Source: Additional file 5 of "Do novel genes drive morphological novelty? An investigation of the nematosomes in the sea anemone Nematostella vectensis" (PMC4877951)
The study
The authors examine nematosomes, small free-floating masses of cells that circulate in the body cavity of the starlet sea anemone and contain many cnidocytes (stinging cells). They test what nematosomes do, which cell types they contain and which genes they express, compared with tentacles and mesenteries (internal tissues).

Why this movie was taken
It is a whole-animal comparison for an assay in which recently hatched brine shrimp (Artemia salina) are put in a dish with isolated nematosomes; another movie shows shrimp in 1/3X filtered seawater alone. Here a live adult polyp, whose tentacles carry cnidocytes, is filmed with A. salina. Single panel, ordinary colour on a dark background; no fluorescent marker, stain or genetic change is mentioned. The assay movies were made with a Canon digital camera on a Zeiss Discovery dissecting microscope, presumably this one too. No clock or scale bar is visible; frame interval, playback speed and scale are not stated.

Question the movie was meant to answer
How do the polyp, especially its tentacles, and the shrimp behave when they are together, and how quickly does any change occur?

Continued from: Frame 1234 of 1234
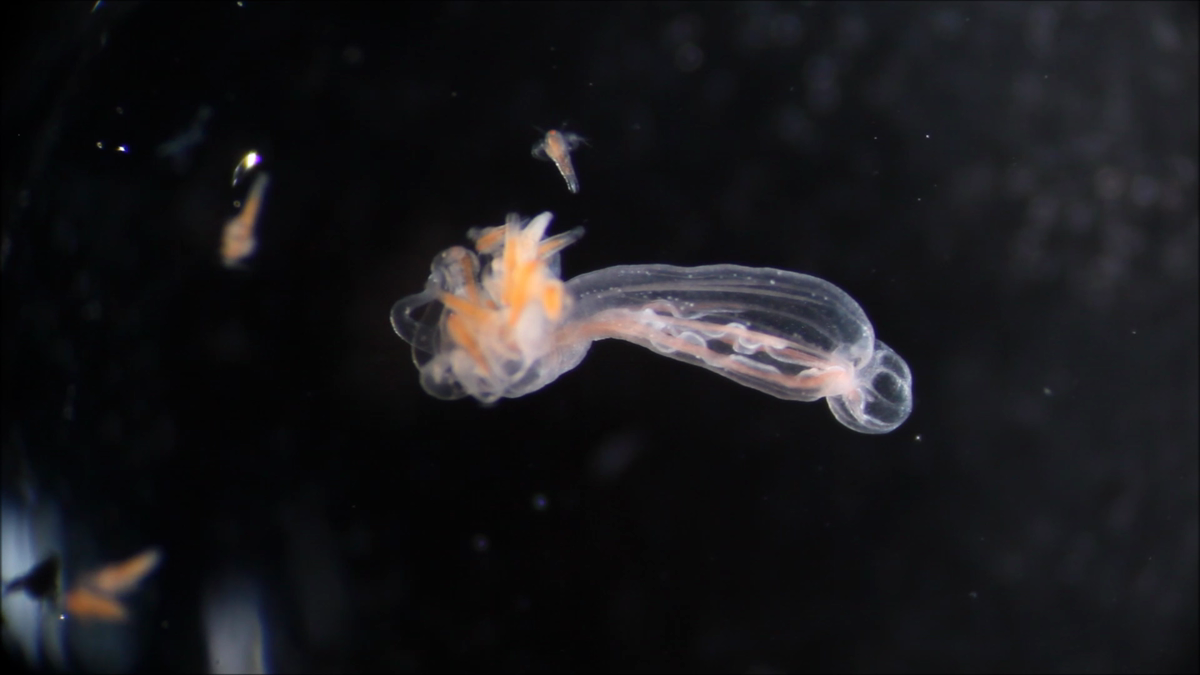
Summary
The *Nematostella* polyp catches prey by combining adhesive, venomous cnidocytes on its tentacles with muscle working against a fluid-filled cavity. Before feeding (frames 1 to about 207), its tentacles were long and a body-wall constriction crept footward. *Artemia* were released around frames 214–217. By frames 244–250 one shrimp had met a tentacle and come to lie near the mouth, while another was lost by frame 256. The first shrimp then moved with the sliding crown (271–280) and was looped by a neighbouring tentacle (276), strong evidence that it was held. The upright tentacle bent around a thrashing shrimp (295–301), another tentacle caught and wrapped one (325–370), and by frame 370 most of the crown had curled around prey, probably through longitudinal-muscle contraction. One tentacle that had lost its shrimp later relaxed, extended and curled around another within about 12 frames (676–688). From then on the polyp mainly compacted and turned its bundle. The constriction continued toward the foot, leaving the part behind it about a quarter of its first length at frame 1234. Cnidocyte discharge and venom are inferred from other work, and swallowing was never visible; one prey end that vanished at frame 1015 reappeared by frame 1096.

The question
The movie answers this partly. Tentacles catch shrimp and bend them to the mouth, while the column neither retracts nor holds prey lastingly. The first probable capture came about 30 frames after release (frames 217–250), and most of the crown was engaged by frame 370, about 150 frames after release. Contact does not guarantee capture (252–256, 304–310). Shrimp away from the crown still swam or turned at frame 1234, so the loss of free movement was local. In the study's seawater-only movie, shrimp also kept moving to the end: only about a tenth of the area they covered was still covered 15 frames later. With isolated nematosomes that overlap rose from about a tenth to nearly nine tenths, so stopping there built up over many hundreds of frames, whereas a tentacle holds a shrimp within tens. Movies at different scales allow only a rough comparison, and seconds cannot be given without the frame interval. A wrapped shrimp moved less and less, but venom is not separated from restraint.

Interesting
First, the constriction travelled from mid-column almost to the foot while the crown fed. Fission pinching forms at a set level (PMC10264993), so a moving ring fits peristalsis better. It slowed to less than half its earlier pace while captures were most frequent (frames about 310–400), then nearly recovered. Peristalsis may therefore be held back during capture rather than wholly separate from tentacle flexion, and may stir the cavity and its nematosomes. I am confident of the movement, less so of the slowing, and not of its function. Tracking the ring and nematosomes in fed and unfed polyps, with muscle activity blocked, would test this.

Second, a forward tentacle coiled without visible prey and opened again (283–310) before catching a shrimp later. Brine shrimp extract alone makes *Nematostella* contract its tentacles (PMC7250568), so dissolved cues or nerve-net signals could have recruited it. I am moderately sure, because hidden contacts are possible. The long-lasting hook of the lower tentacle is weaker evidence, since it formed while shrimp were at its tip. Touching one tentacle with prey extract, compared with plain water, during neuronal calcium imaging would help.

Third, some contacts became captures while others failed. Shrimp stayed with the tail end at the column wall for about 50 frames near the waist (298–350) and for over 100 near the foot (523–661), yet left. Cnidocyte density, type or prior discharge may set the threshold. Confidence is low, since depth hides true contact. Two-angle, high-speed filming with counts of discharged capsules per contact would test it.

